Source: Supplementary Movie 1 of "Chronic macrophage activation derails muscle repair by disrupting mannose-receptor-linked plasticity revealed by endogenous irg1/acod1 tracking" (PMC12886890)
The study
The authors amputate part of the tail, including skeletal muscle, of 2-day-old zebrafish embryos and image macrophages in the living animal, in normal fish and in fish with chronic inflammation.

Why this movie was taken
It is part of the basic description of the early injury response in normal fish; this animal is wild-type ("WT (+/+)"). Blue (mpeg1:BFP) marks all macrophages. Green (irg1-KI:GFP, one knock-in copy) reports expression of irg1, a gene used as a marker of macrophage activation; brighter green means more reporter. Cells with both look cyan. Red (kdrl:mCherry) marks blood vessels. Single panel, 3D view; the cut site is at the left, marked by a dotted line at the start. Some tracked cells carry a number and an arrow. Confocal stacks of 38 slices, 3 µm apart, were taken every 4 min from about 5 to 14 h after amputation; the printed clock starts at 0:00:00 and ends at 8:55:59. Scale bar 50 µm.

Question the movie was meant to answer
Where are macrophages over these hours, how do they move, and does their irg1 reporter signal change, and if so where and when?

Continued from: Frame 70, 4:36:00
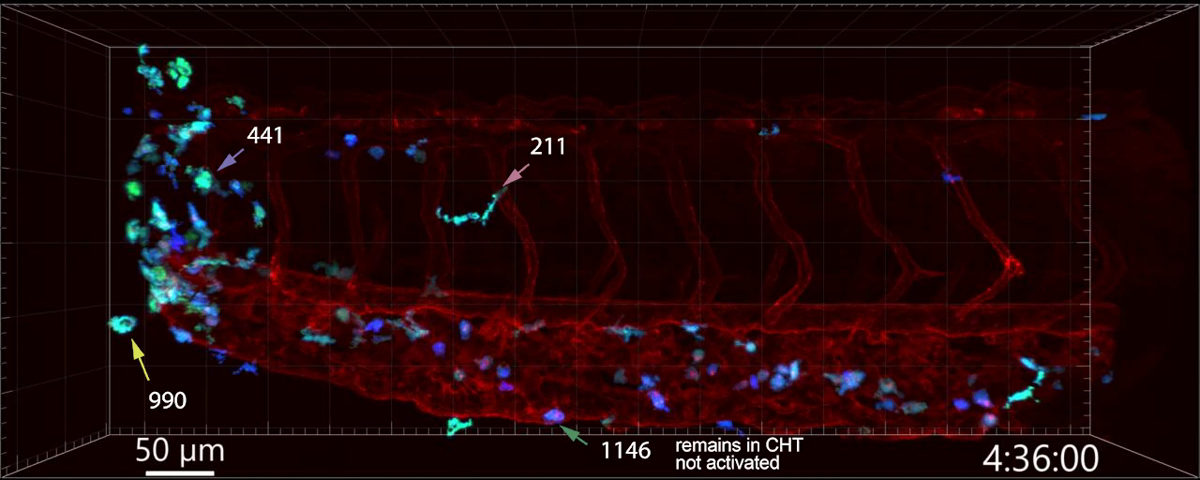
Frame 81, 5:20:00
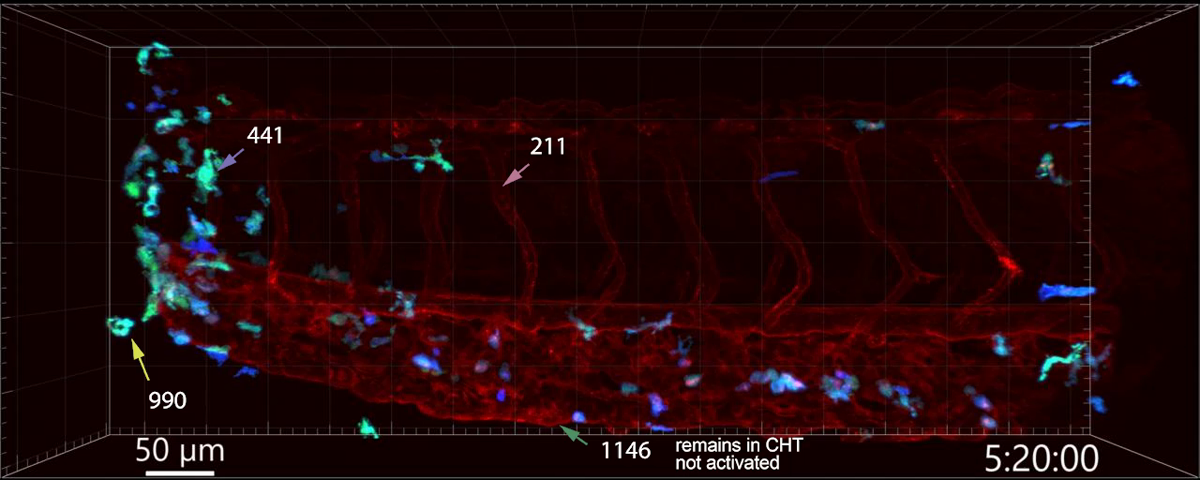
Macrophage recruitment is reaching the muscle far from the injury again, while the wound holds its arrivals only loosely. A distant, mostly BFP macrophage crawls about 115 µm woundward in two bursts of roughly 4 µm/min, pausing from about 4:56 to 5:12. Near the trunk end, more BFP-rich, elongated macrophages enter view with little reporter.

At the ventral wound, the mostly BFP recent arrival stretches along the axial vessels, is almost lost at 4:56, lies some 50 µm farther from the cut by 5:04, then moves back. This looks more like patrolling than docking. An hour after reaching the wound it still carries almost no reporter, while double-positive neighbours crowd around it, so being at the wound is not enough to induce irg1 strongly in every macrophage.

Reporter-bright 441 spreads branches in all directions without travelling, consistent with a shift to local probing. Macrophage 211 finally gains about 50 µm dorsally and woundward, mostly after 5:04, keeping GFP about equal to BFP until it meets a GFP-rich neighbour and their outlines mix. The reporter-bright ventral macrophage turns woundward again, about 65 µm along the margin. Cell 1146 shifts about 20 µm within the haematopoietic tissue, still mostly BFP, showing that unactivated does not mean immobile.

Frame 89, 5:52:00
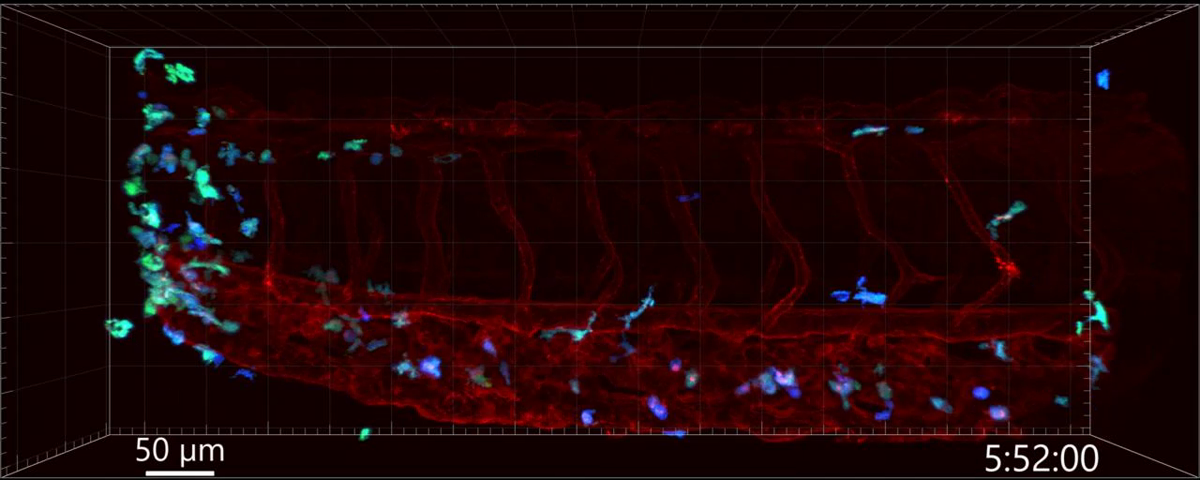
Macrophage recruitment from distant muscle continues without strong irg1 reporter. One BFP-bright macrophage crawls about 150 µm woundward. It sends a thin process toward the base of an intersegmental vessel by 5:24, stretches to some 70 µm across that level by 5:32, then draws in its rear, averaging about 5 µm/min. The front probably finds a passage and anchors before rear contraction brings the body through. A fainter BFP macrophage advances at a steadier 2 µm/min. Closer to the wound, a double-positive plexus macrophage reaches a process dorsally from 5:32 and by 5:52 is stretched across the axial vessels into the muscle: the haematopoietic tissue is releasing a cell.

By contrast, a strongly reporter-positive cell at the trunk end of the plexus moves trunkward, then dorsally, so activation does not dictate homing. A modestly double-positive neighbour shifts about 50 µm ventrally and woundward, carrying an mCherry-positive spot, possibly ingested vessel material or autofluorescence.

At the wound, 441 and 990 stay put. Macrophage 211 slips another 60 µm or so woundward past a stationary BFP neighbour, separates from it at 5:48 and stays strongly reporter-positive until it can no longer be identified with certainty at 5:52. A GFP-bright body near the dorsal cut appears by 5:32, too abruptly for induction; it probably moved in.

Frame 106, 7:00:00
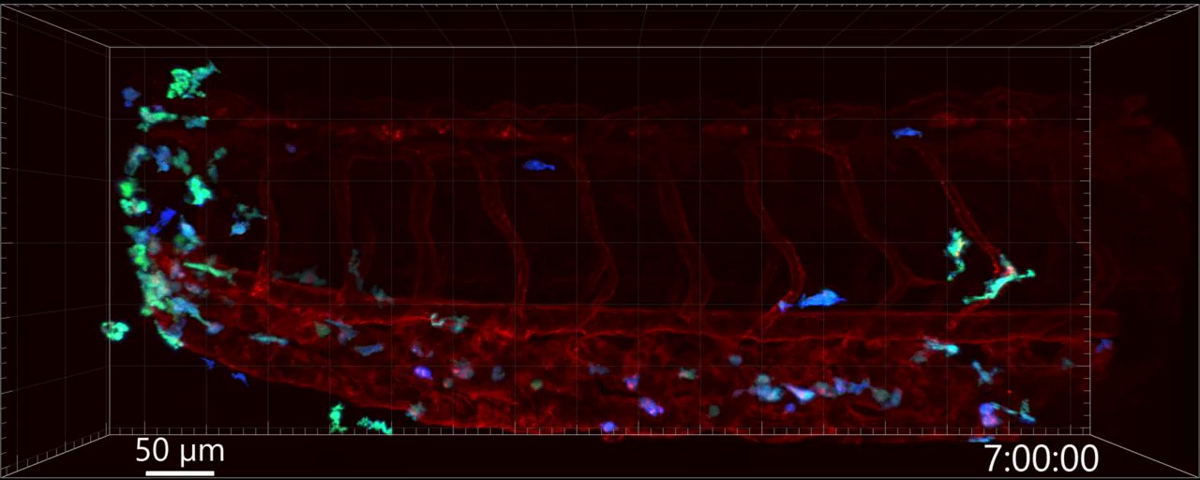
Activated macrophages are gathering at a site in the muscle far from the cut, so the wound is probably not the only attractant. The reporter-bright cell from the trunk end of the plexus crawls to a kinked intersegmental vessel studded with mCherry-bright specks, reaching it by 6:24 and staying beside a double-positive macrophage already there. That resident brought an mCherry-positive spot with it; another reporter-positive cell, also carrying mCherry-positive spots, descends toward them. Local vessel debris could explain the gathering, but uptake is not resolved yet.

Recruitment continues nearby. The double-positive macrophage leaving the plexus is free in the muscle by 5:56 and sprints about 120 µm dorsally and woundward at 6–7 µm/min from 6:04 to 6:24, then is lost after 6:40. The haematopoietic tissue thus supplies a fast, already positive recruit, and activation does not impose slow crawling. A mostly BFP companion gains about 100 µm, then stalls. Another, the BFP-bright cell that had come in from the trunk end, runs on until 6:00, retreats some 90 µm trunkward by 6:36, then returns at about 5 µm/min.

Near the cut, the dorsal muscle empties while the wound band grows more strongly reporter-positive. The mostly BFP arrival at its ventral side remains almost reporter-free.

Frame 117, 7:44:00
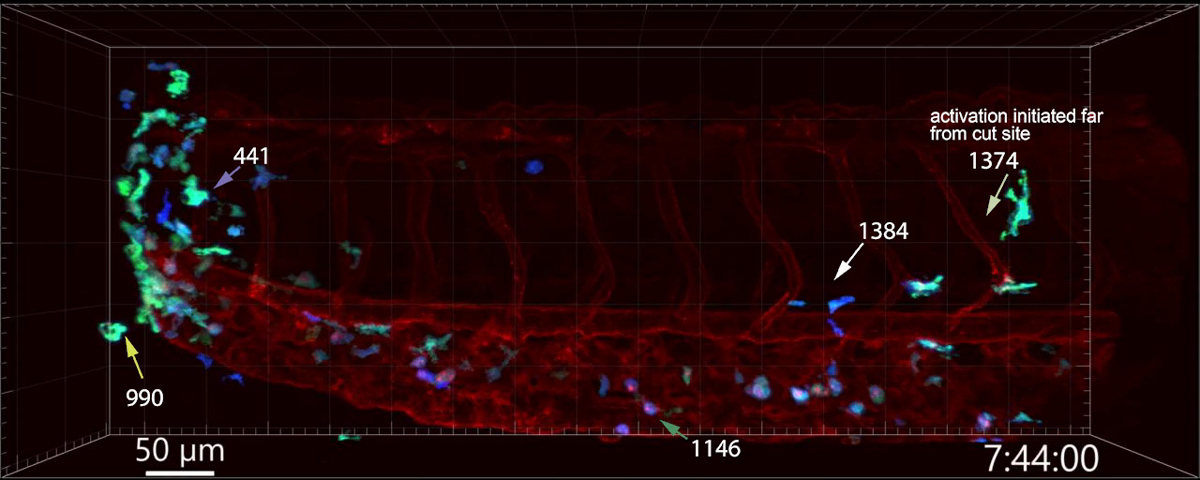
Macrophage numbers may be growing by local division as well as recruitment. The mostly BFP macrophage 1384, the cell that had retreated trunkward and come back, pulls in its processes after 7:04 and is spherical by 7:12. It turns oval at 7:28, is pinched by 7:32, two-lobed at 7:36, and by 7:40 two bodies of similar size lie side by side and spread processes. This sequence fits mitosis and cytokinesis far better than fragmentation, although chromosomes are not labelled. A ventral piece trails from the trunkward daughter and is probably its process crossing the axial vessels rather than a third cell. The mother shows little irg1 reporter throughout.

The gathering at the kinked vessel is temporary. Macrophage 1374, already double-positive with mCherry-positive spots, clings to the vessel until 7:28, then crawls some 55 µm ventrally and woundward (about 3.5 µm/min). A reporter-bright neighbour leaves dorsally, while another stays beside the mCherry specks. Macrophage 1374 is annotated as activated far from the cut; its reporter is plainly on there, but the switch-on itself is not seen here.

At the wound, 441 and 990 stay put, and a bright BFP macrophage with almost no reporter still sits between them. The cell now labelled 1146 is a rounded, mostly BFP macrophage in the plexus.

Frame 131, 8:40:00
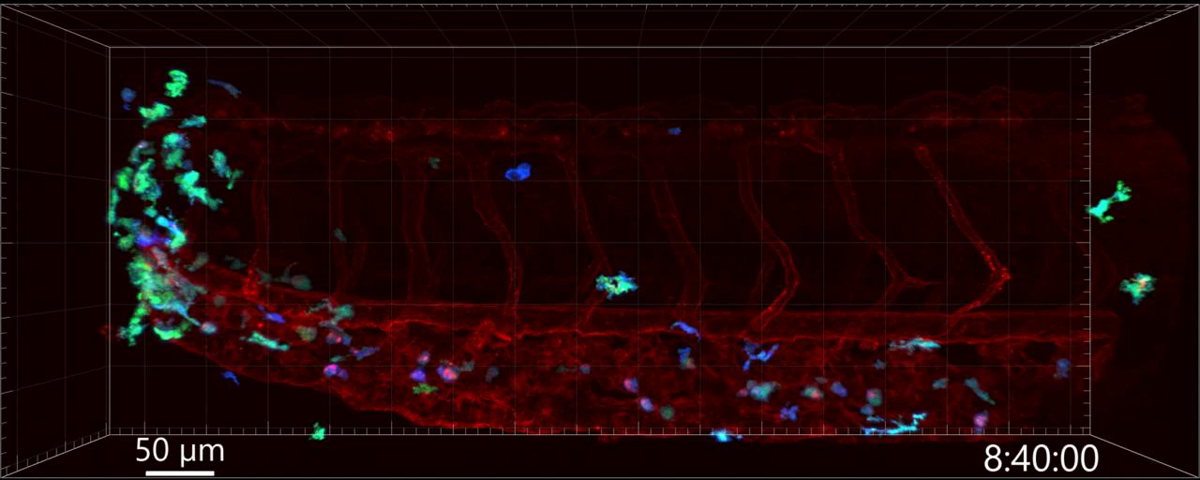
A macrophage appears to strip debris from the kinked vessel and carry it off. The reporter-positive cell that had lingered there leaves around 8:00–8:04 and moves about 90 µm trunkward. At that moment the bright mCherry knot loses about two-thirds of its bright area and stays small, while the departing cell holds roughly twice the mCherry it had on arrival. Another equally reporter-bright neighbour has no such spots, which argues against GFP spill-over or general autofluorescence. Ingestion of vessel material is the likeliest reading, though engulfment itself is not resolved.

Activated macrophages leave in opposite directions, so irg1 expression permits fast homing without dictating it. Double-positive 1374 crawls about 225 µm woundward through the muscle, at 2–3 µm/min until 8:12 and then 5–6.5 µm/min, slowing slightly and ending branched. The bright neighbour climbs dorsally until about 8:04, then turns trunkward.

The two bodies left by 1384 behave as separate daughters. One races about 120 µm woundward by 8:00, gives back some 45 µm, then dips into the haematopoietic tissue by 8:24; the other crosses the axial vessels into that tissue by 7:52. Both remain mostly BFP.

At the ventral wound, 990 can no longer be separated from 8:16, having probably joined the cluster. Cell 441 holds its place, and the cell labelled 1146 stays mostly BFP.

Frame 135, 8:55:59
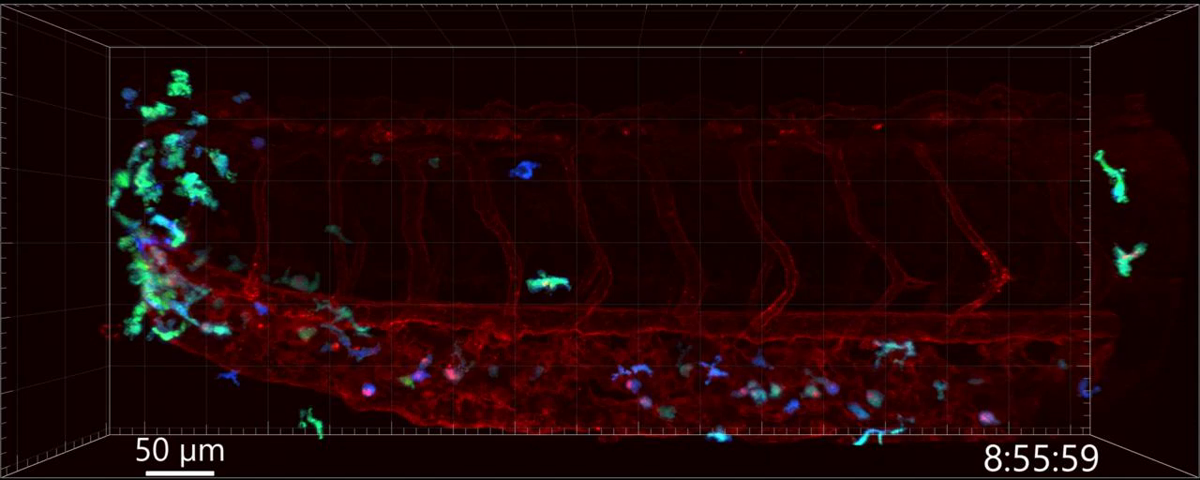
The wound is still drawing in activated macrophages at about 14 h. Double-positive 1374 keeps crawling woundward through the muscle and clears the next intersegmental vessel, but slows to roughly 3 µm/min (about 50 µm). It alternates between branched and elongated, consistent with cycles of probing and pulling forward, and its mCherry-positive spots travel with it. Near the ventral wound, another reporter-positive macrophage advances some 30 µm and by 8:52 runs into a rounded cell at the edge of the cluster.

By contrast, the two activated macrophages toward the trunk reshape without clear homing. A mostly BFP macrophage in the dorsal muscle remains nearly stationary, extending only a short process. Two mostly BFP macrophages crawl woundward within the haematopoietic tissue, probably the daughters of 1384, though overlap at 8:44 blurs their identity.

The wound population ends strongly reporter-positive: over the movie its GFP has risen by about half while BFP has fallen by a third. Macrophage 211 was the clearest cell to gain reporter while under watch, and it did so about 250 µm from the cut; 441 and 1374 were also positive before arriving. Wound contact is therefore unnecessary for activation, but what triggers it in a given cell stays open.

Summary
Wounded tail tissue draws macrophages from the muscle and haematopoietic tissue, and irg1 activation builds both at the wound and far from it. At 0:00:00, about 5 h after amputation, macrophages already line the cut with mixed reporter levels. Between 0:40 and 4:36 macrophage 211 goes from mostly BFP to equal GFP and BFP in the muscle, about 250 µm from the cut; 441 is double-positive from the start and reaches the wound by 4:36. Between 2:12 and 4:16 a mostly BFP macrophage runs nearly 500 µm to the wound in bursts of up to about 9 µm/min, then stays there for hours with almost no reporter. One plexus macrophage is seen leaving for the muscle (5:32–5:56). Activated cells gather at a kinked vessel between 6:00 and 7:44, then disperse, one with mCherry-positive material, while 1384 divides nearby. By 8:55:59 the wound band is the largest reporter-bright population. Since irg1 makes anti-inflammatory itaconate, this probably helps tune inflammation, though the movie tests no function.

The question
Largely answered. Macrophages occupy wound, muscle and plexus throughout. They crawl in bursts, often but not always woundward, with pauses and reversals; the plexus ends with roughly a third fewer distinguishable cells, though BFP dimming makes that count uncertain. The reporter signal does change. Across the wound band GFP rises steadily by about half while BFP falls by a third, so the GFP-to-BFP ratio more than doubles (0.5 to 1.2); in the plexus GFP changes much less. Away from the cut, 211's ratio rises from 0.4 to 1.0 over about 4.5 h, its GFP more than doubling while BFP stays bright. Its lag behind gene induction is unknown. Ratios in 441 also climb, but mainly because BFP fades. Bleaching cannot explain everything: the BFP-rich recruit and plexus cell 1146 keep bright BFP and a flat ratio. Activation therefore need not await wound contact, and wound residence does not guarantee it. In tail-fin wounds a tnfa reporter likewise marked macrophages that arrived already activated (PMC4521581). The trigger is not shown.

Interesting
Position alone does not set activation: 211 switches on far from the cut, while a recruit living at the wound from 4:16 to about 8:00 stays nearly reporter-free. I am fairly sure of both tracks. The two cells may differ in origin; others found muscle-resident macrophages faster and earlier to a wound than plexus ones (PMC6413720). Photoconverting each pool and following irg1 reporter would test this.

Around 8:00–8:04 the kinked vessel loses its mCherry knot as a reporter-positive macrophage leaves with about twice its earlier mCherry. Local debris may be a second attractant and is probably ingested. Another GFP-bright neighbour lacks spots, so autofluorescence is less likely. High-resolution imaging of engulfment and laser injury of one vessel would settle it.

Macrophage 1384 rounds up (7:12), pinches and yields two crawling bodies (7:40). I am fairly confident this is division, adding macrophages while the reporter is low. A histone-labelled line or EdU would confirm it.

Mostly BFP and reporter-positive macrophages both sprint and both reverse, so motility and irg1 expression may be controlled separately. Tracking speed against per-cell GFP, in irg1 mutants and with chemokine receptors blocked, would test this.

